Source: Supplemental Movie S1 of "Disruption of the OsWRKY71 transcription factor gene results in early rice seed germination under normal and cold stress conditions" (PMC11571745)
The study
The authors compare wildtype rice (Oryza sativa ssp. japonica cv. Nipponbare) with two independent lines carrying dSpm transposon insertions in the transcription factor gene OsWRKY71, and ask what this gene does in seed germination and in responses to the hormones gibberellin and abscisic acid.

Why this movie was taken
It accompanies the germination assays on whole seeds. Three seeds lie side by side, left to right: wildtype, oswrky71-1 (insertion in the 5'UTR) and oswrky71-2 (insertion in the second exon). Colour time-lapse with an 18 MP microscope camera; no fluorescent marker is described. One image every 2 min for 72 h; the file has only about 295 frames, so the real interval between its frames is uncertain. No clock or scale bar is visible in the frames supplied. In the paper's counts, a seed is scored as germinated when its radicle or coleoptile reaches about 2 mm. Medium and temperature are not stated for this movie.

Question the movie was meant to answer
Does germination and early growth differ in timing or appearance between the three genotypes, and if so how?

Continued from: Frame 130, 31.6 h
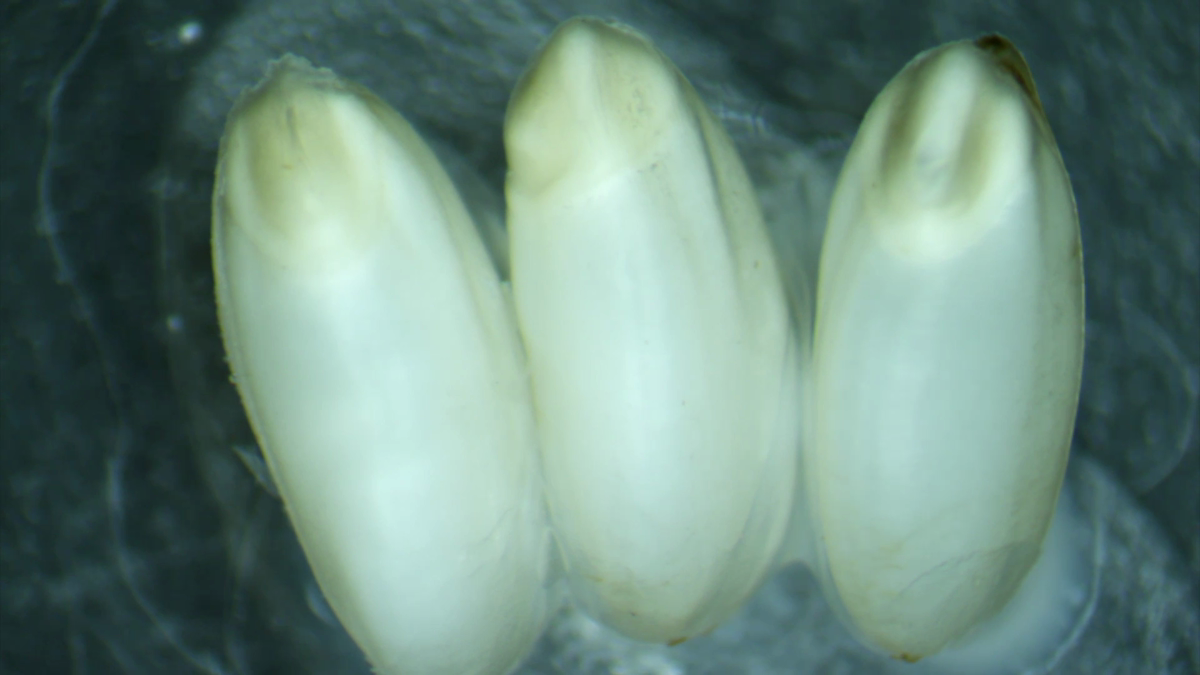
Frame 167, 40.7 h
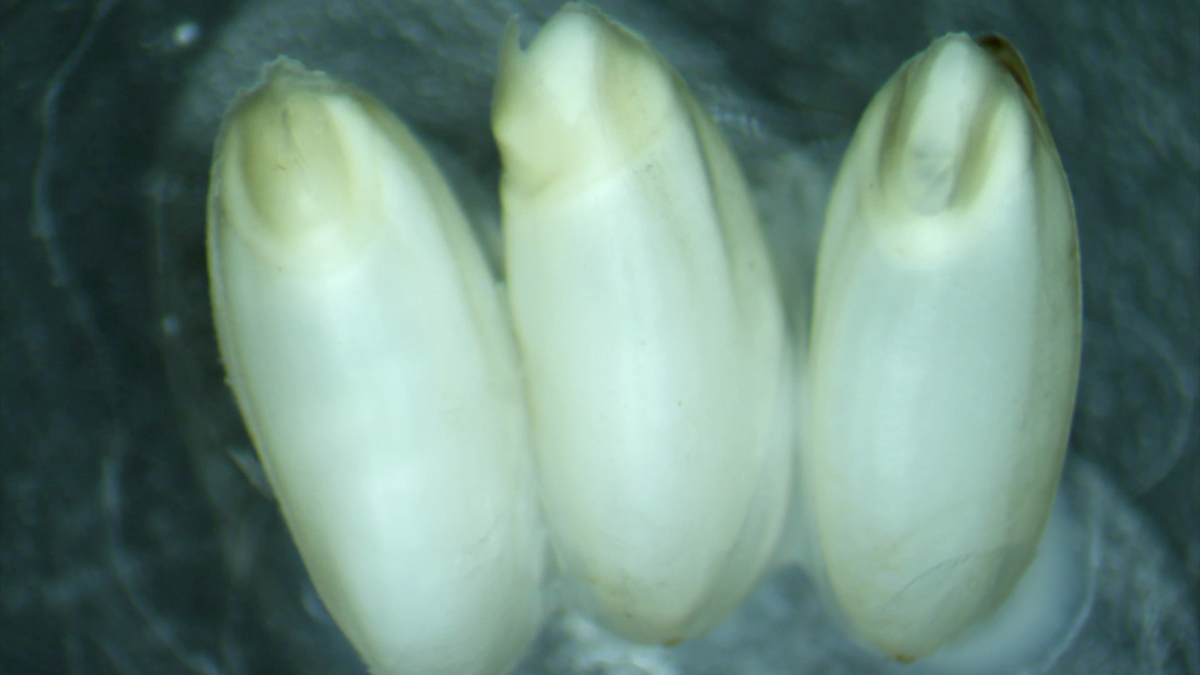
Both mutant embryos have now broken their coverings, while wildtype stays closed. In oswrky71-1 a small nick opens at the embryo tip at about 37 h and grows slowly; between 38.9 and 39.2 h it gives way into a thin pointed flap, exposing a smooth white bulge that is clearer still by 40.7 h. A slow nick followed by sudden opening suggests that expanding tissue loaded the pericarp and seed coat until they tore. The bulge is probably the coleorhiza, since in rice the radicle end faces the grain tip and the coleorhiza is the first part to protrude from the pericarp (PMC4981591), but it could be another part of the axis.

In oswrky71-2, the central ridge whitens and broadens, and its lower knob becomes a rounded, greyer end. A ragged margin appears along the ridge at about 37–38 h and is distinct by 40 h, so its covering has split too, by a quieter tear. Its tip rises by about 2% of grain length while the endosperm stays still, which supports real axis expansion.

The wildtype embryo gains only a sharper border. Both mutants therefore seem ahead, and the two tears are too close to rank. This is consistent with OsWRKY71 restraining germination, but there is one grain each, and neither projection approaches the 2 mm threshold.

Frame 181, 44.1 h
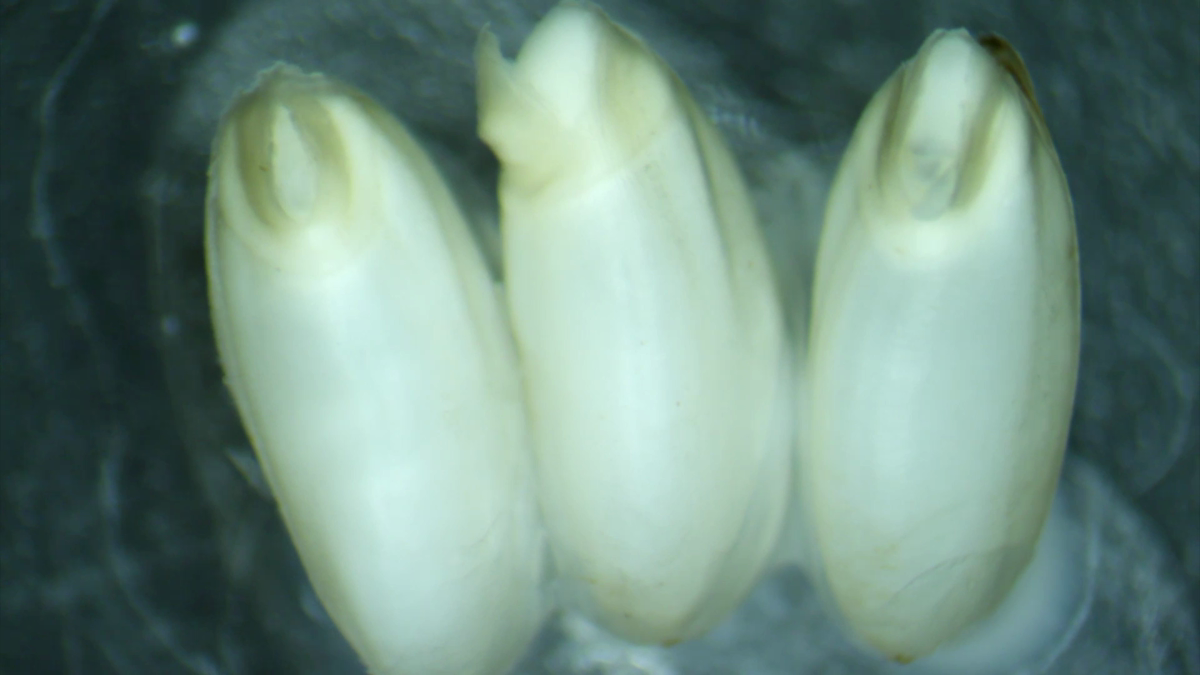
The wildtype embryo has now ruptured its covering, so its axis is probably expanding too. Between 41.9 and 42.4 h a narrow, ragged slit opens lengthwise beside a small existing crease, perhaps a weak line in the pericarp and seed coat. It gapes into a spindle by 42.9 h and then widens more slowly, exposing pale tissue with a smooth, rounded, greyer lower end, probably the coleoptile. A fast tear followed by slow spreading suggests sudden release of built-up tension, then continued axis growth.

This opening resembles the pale ridge and rounded end in oswrky71-2, whose torn margins also become clearer. That ridge keeps broadening, and its tip lifts slightly farther above the stationary grain. In oswrky71-1, the torn flap is pushed farther from the white bulge and its flank swells outward.

Wildtype therefore opens about 3 h after the oswrky71-1 flap gave way, and about 5 h after its first nick. The order still fits OsWRKY71 restraining germination, but such a lag could be ordinary variation between grains. None clearly reaches the 2 mm threshold.

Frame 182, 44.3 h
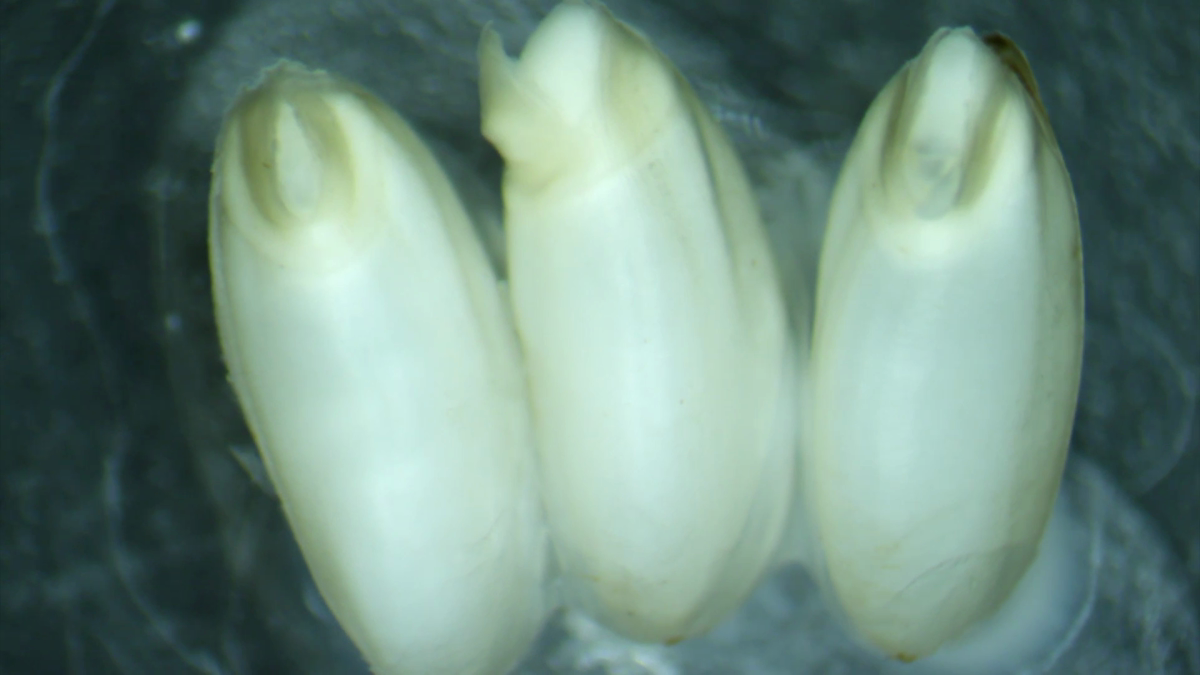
None of the three embryos has grown measurably over this short interval. All three grains shift together by the same small amount, and marks in the surrounding medium shift with them, so the preparation moved and no axis pushed its grain along.

Relative to its own grain, the wildtype embryo keeps the same spindle-shaped opening with its ragged edge and rounded lower end; any widening is too slight to separate from frame-to-frame variation. That fits the slow phase after the tear: the tension stored in the covering has already been released, so further gaping probably depends on the axis cells taking up water and extending their walls, which is too slow to see over minutes. The torn flap and white bulge of oswrky71-1 and the ridge with its greyer end in oswrky71-2 also hold their form. The genotype comparison is therefore unchanged, and no axis clearly reaches the 2 mm threshold.

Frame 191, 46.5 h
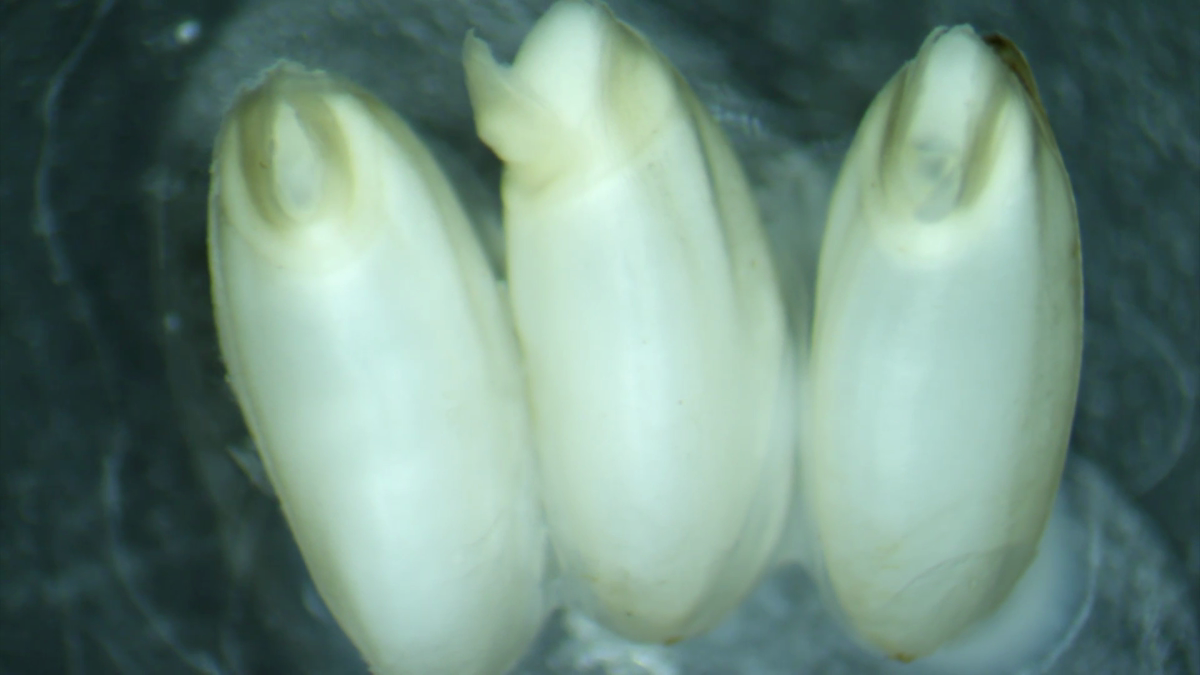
Both mutant axes are still working free of their torn coverings, most plainly in oswrky71-1. Its flap and the embryo flank below swing steadily away from the grain, while the white bulge beside them widens slightly and the gap between them opens. Steady movement with no new tear suggests that growing tissue is pushing the covering, probably as axis cells take up water and their walls yield, although the torn tissue could also be curling as it relaxes.

In oswrky71-2, the split covering lifts at the embryo tip into a small flap, with a dark gap between it and the white ridge from about 45 h, and the tip itself rises very slightly. The wildtype opening widens and lengthens only slightly, and its rounded lower end stands out a little more, in line with the slow growth expected after rupture.

The two mutants therefore behave alike in kind, but oswrky71-1 moves more, and the differing views of the embryos prevent a comparison of growth rates after rupture. No radicle or coleoptile clearly approaches 2 mm.

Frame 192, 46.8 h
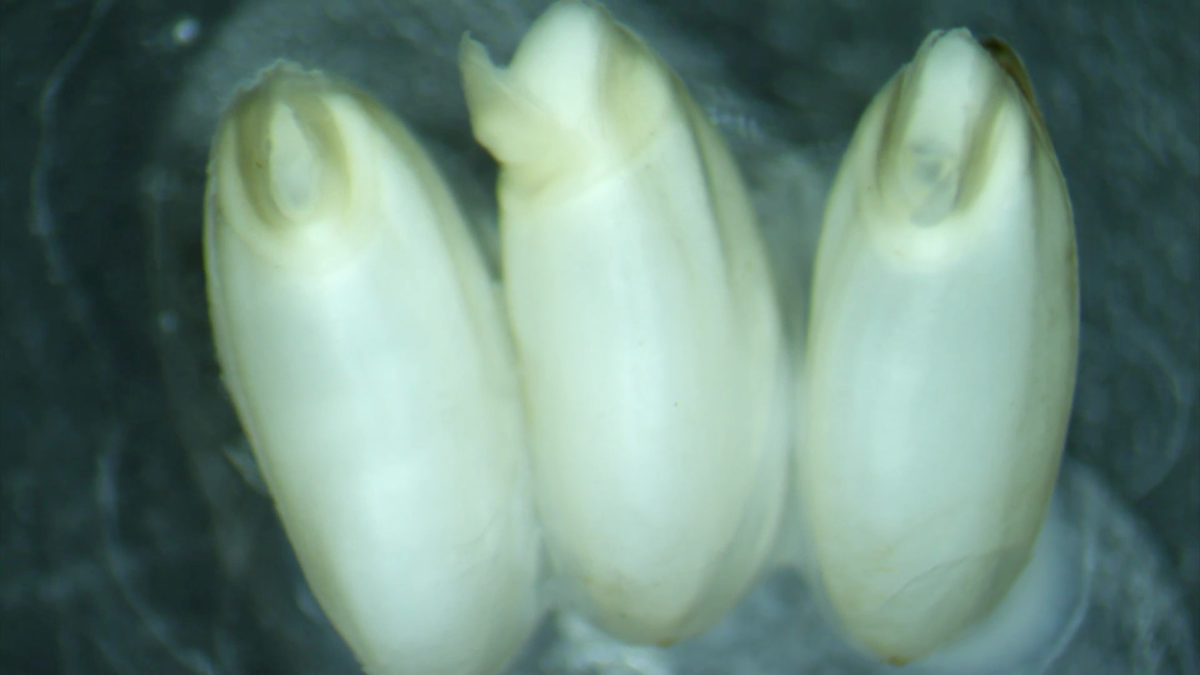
None of the three embryos shows measurable growth over these few minutes. All the grains shift slightly, and marks in the surrounding medium move much the same way, so the preparation was displaced and no axis pushed its grain along.

Relative to its own grain, the wildtype embryo keeps the same spindle-shaped opening, with its rounded, greyer lower end still seated inside the torn covering. The oswrky71-1 flap stays at about the same distance from the white bulge, and the oswrky71-2 ridge and rounded end hold their form. This fits slow, wall-limited axis expansion, which would be too small to see over so short a time. The oswrky71-1 flap does not spring or curl abruptly, but this interval is too brief to tell pushing by growing tissue from slow relaxation of the covering. The genotype comparison is unchanged, and no radicle or coleoptile clearly approaches 2 mm.

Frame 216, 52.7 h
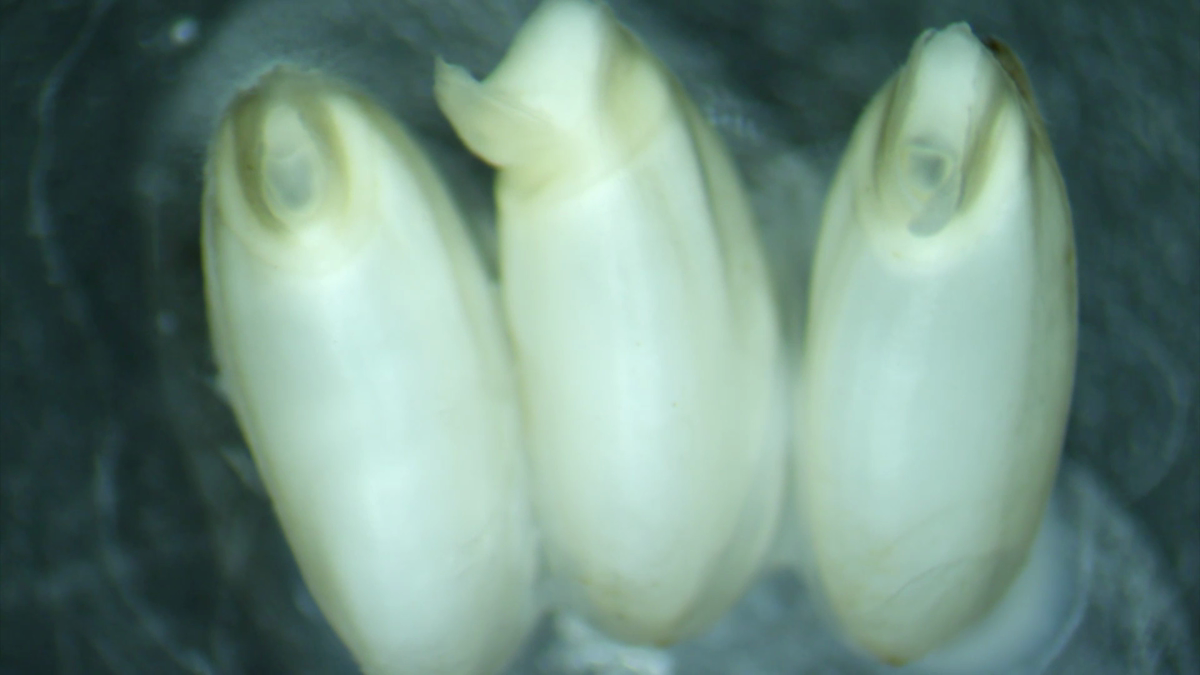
The coleoptile is probably now swelling at the embryo surface in both wildtype and oswrky71-2. In wildtype, the rounded lower end of the exposed tissue broadens and becomes greyer and more translucent, and by about 49.7 h a curved upper border sets it off from the paler tissue toward the grain tip. In oswrky71-2, a similar grey, ringed disc sharpens gradually within the ridge. Such clearing would fit axis cells filling with water and enlarging their vacuoles, so that they scatter less light, with the coleoptile bordering the paler coleorhiza or epiblast. Because both embryos face the camera, growth toward the viewer would be underestimated.

The oswrky71-1 flap keeps swinging outward while the white bulge beside it barely changes. Expansion is therefore probably concentrated beneath the flap, on the coleoptile side, though slow curling of the covering remains possible.

Wildtype now closely resembles oswrky71-2, so any mutant lead is small, and no radicle or coleoptile clearly reaches 2 mm.

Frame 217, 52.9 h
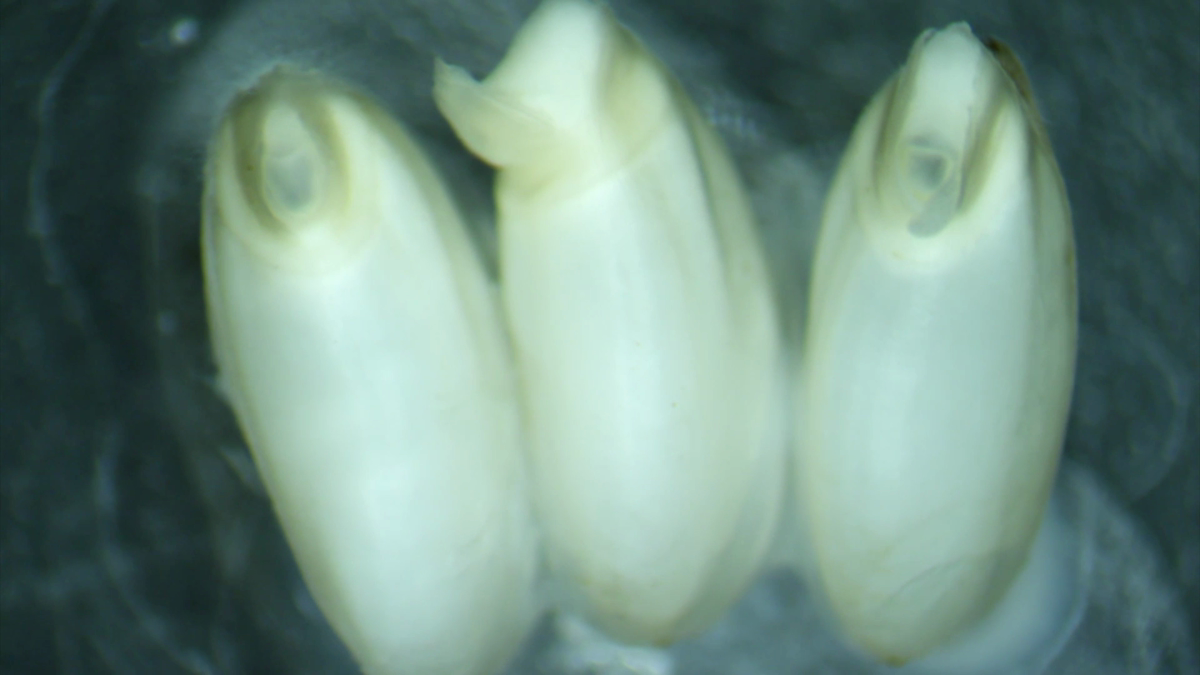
None of the three embryos has grown measurably over these few minutes, and the preparation itself stays still. In wildtype, the translucent, rounded end, probably the coleoptile, keeps the same size and the same curved border with the paler tissue toward the grain tip, still seated between the edges of the torn covering. The oswrky71-2 grey disc and the oswrky71-1 flap and white bulge also hold their form.

The clearing in the wildtype and oswrky71-2 axes is therefore stable from frame to frame, as expected if it reflects tissue hydration and cell enlargement, and less like a passing glint from surface water. Axis expansion at the slow pace seen over the previous hours would be too small to detect here. The interval is too short to separate growth from curling beneath the oswrky71-1 flap, and it leaves the genotype comparison unchanged, with no radicle or coleoptile clearly at 2 mm.

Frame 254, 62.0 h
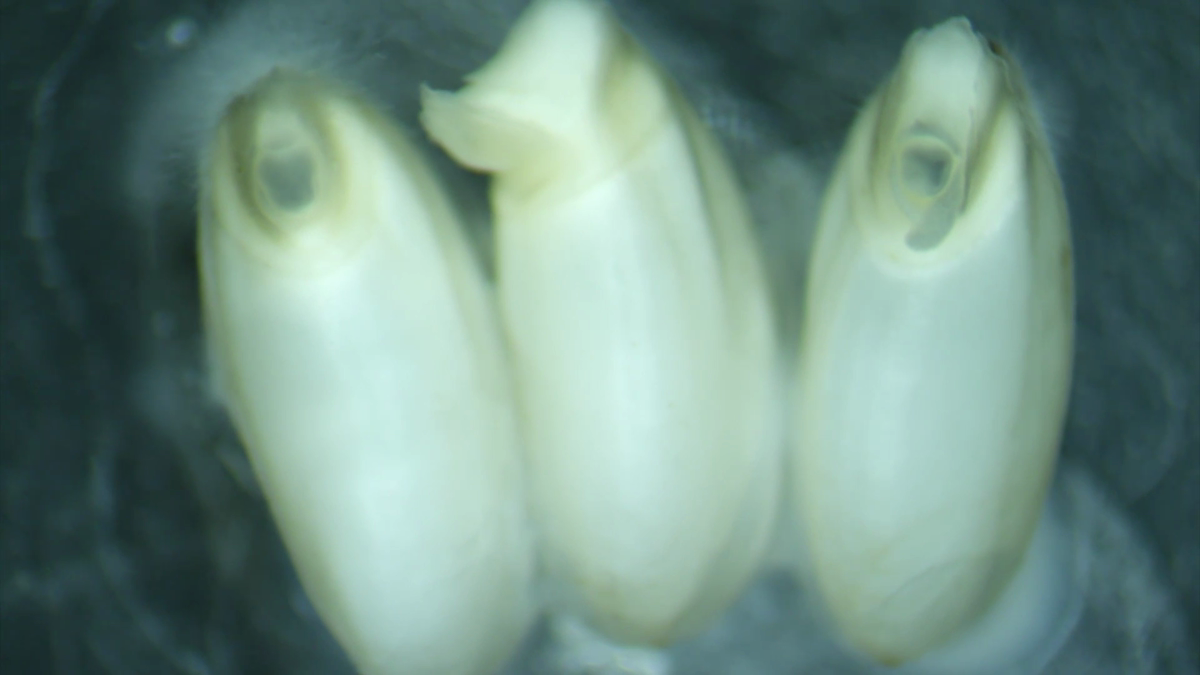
The axes keep expanding very slowly at most, and the exposed tissue in wildtype and oswrky71-2 is clearing more than it is lengthening. In wildtype, the rounded lower end, probably the coleoptile, darkens progressively without measurable widening, while its arched border with the paler tissue toward the grain tip sharpens. The ringed disc in oswrky71-2 also becomes darker and more sharply rimmed. Such gradual clearing fits water-filled, vacuolating cells scattering less light, but waterlogged tissue or a fluid-filled hollow would look similar, so clearing alone does not prove elongation.

A haze of fine threads also grows around the grains. Around the wildtype embryo end it is resolvable by about 55 h and thickens steadily; along the oswrky71-2 flank it appears by about 58–62 h. The threads arise from the outer grain margin while the exposed axes look bare, so they are probably fungal hyphae. In Nipponbare, coleorhiza hairs cover the embryo surface instead, and none form when the seed is fully under water (PMC8567703).

The oswrky71-1 flap swings farther out and back toward the endosperm, while its white bulge barely lengthens. The oswrky71-2 tip extends by under 1% of grain length. Wildtype is changing much as oswrky71-2 does, so these grains show no growing mutant lead. No axis clearly reaches 2 mm, although growth toward the viewer could be missed.

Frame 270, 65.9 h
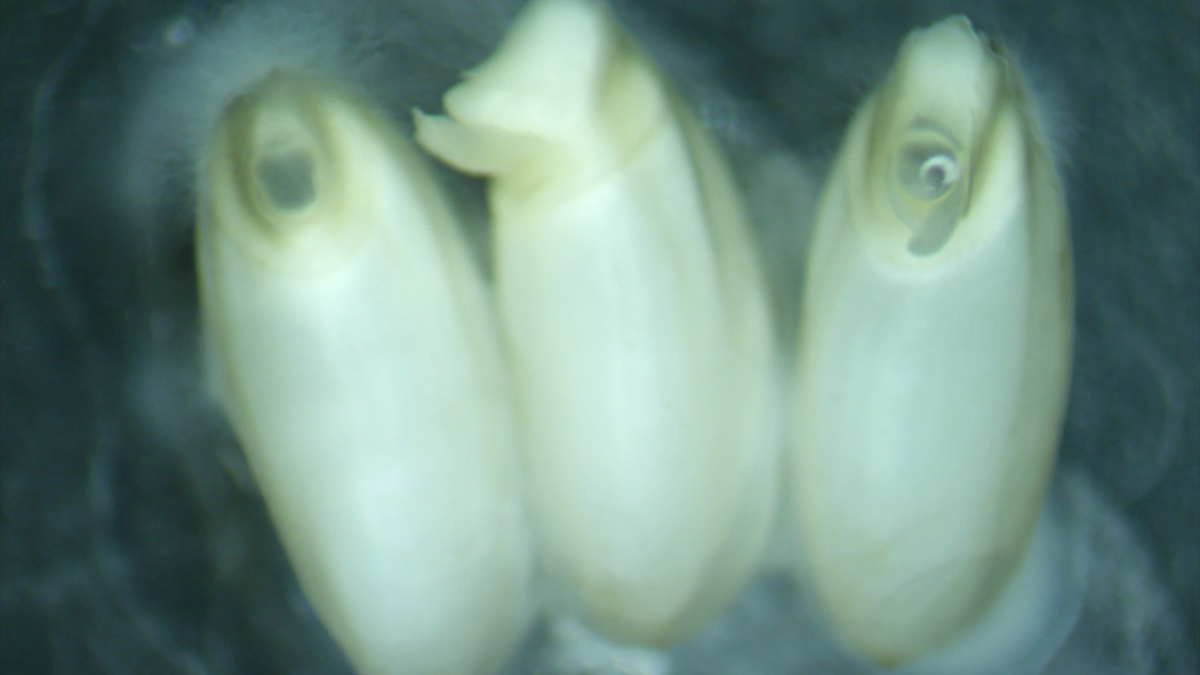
The oswrky71-1 covering keeps peeling from its axis: from about 63.9 h the flap folds farther toward the endosperm and uncovers more of the white tissue, opening a deep cleft between them. That tissue barely lengthens, so slow curling of the torn covering now looks at least as likely as pushing by growing cells.

In oswrky71-2, a bright ring appears inside the grey disc between 65.1 and 65.9 h and enlarges, most likely a gas bubble. This strengthens the earlier alternative that the disc is partly a fluid-filled hollow, so calling it a swelling coleoptile is less secure. The similar grey wildtype patch holds its size.

The thread fringe keeps thickening around the wildtype embryo end and along the oswrky71-2 flank, still rooted on the outer grain rather than on the exposed axes. This continues to favour fungal hyphae over coleorhiza hairs. Microbial growth could soften embryo tissue or slow the axes, further limiting comparison. No axis clearly reaches 2 mm, and no mutant lead is growing.

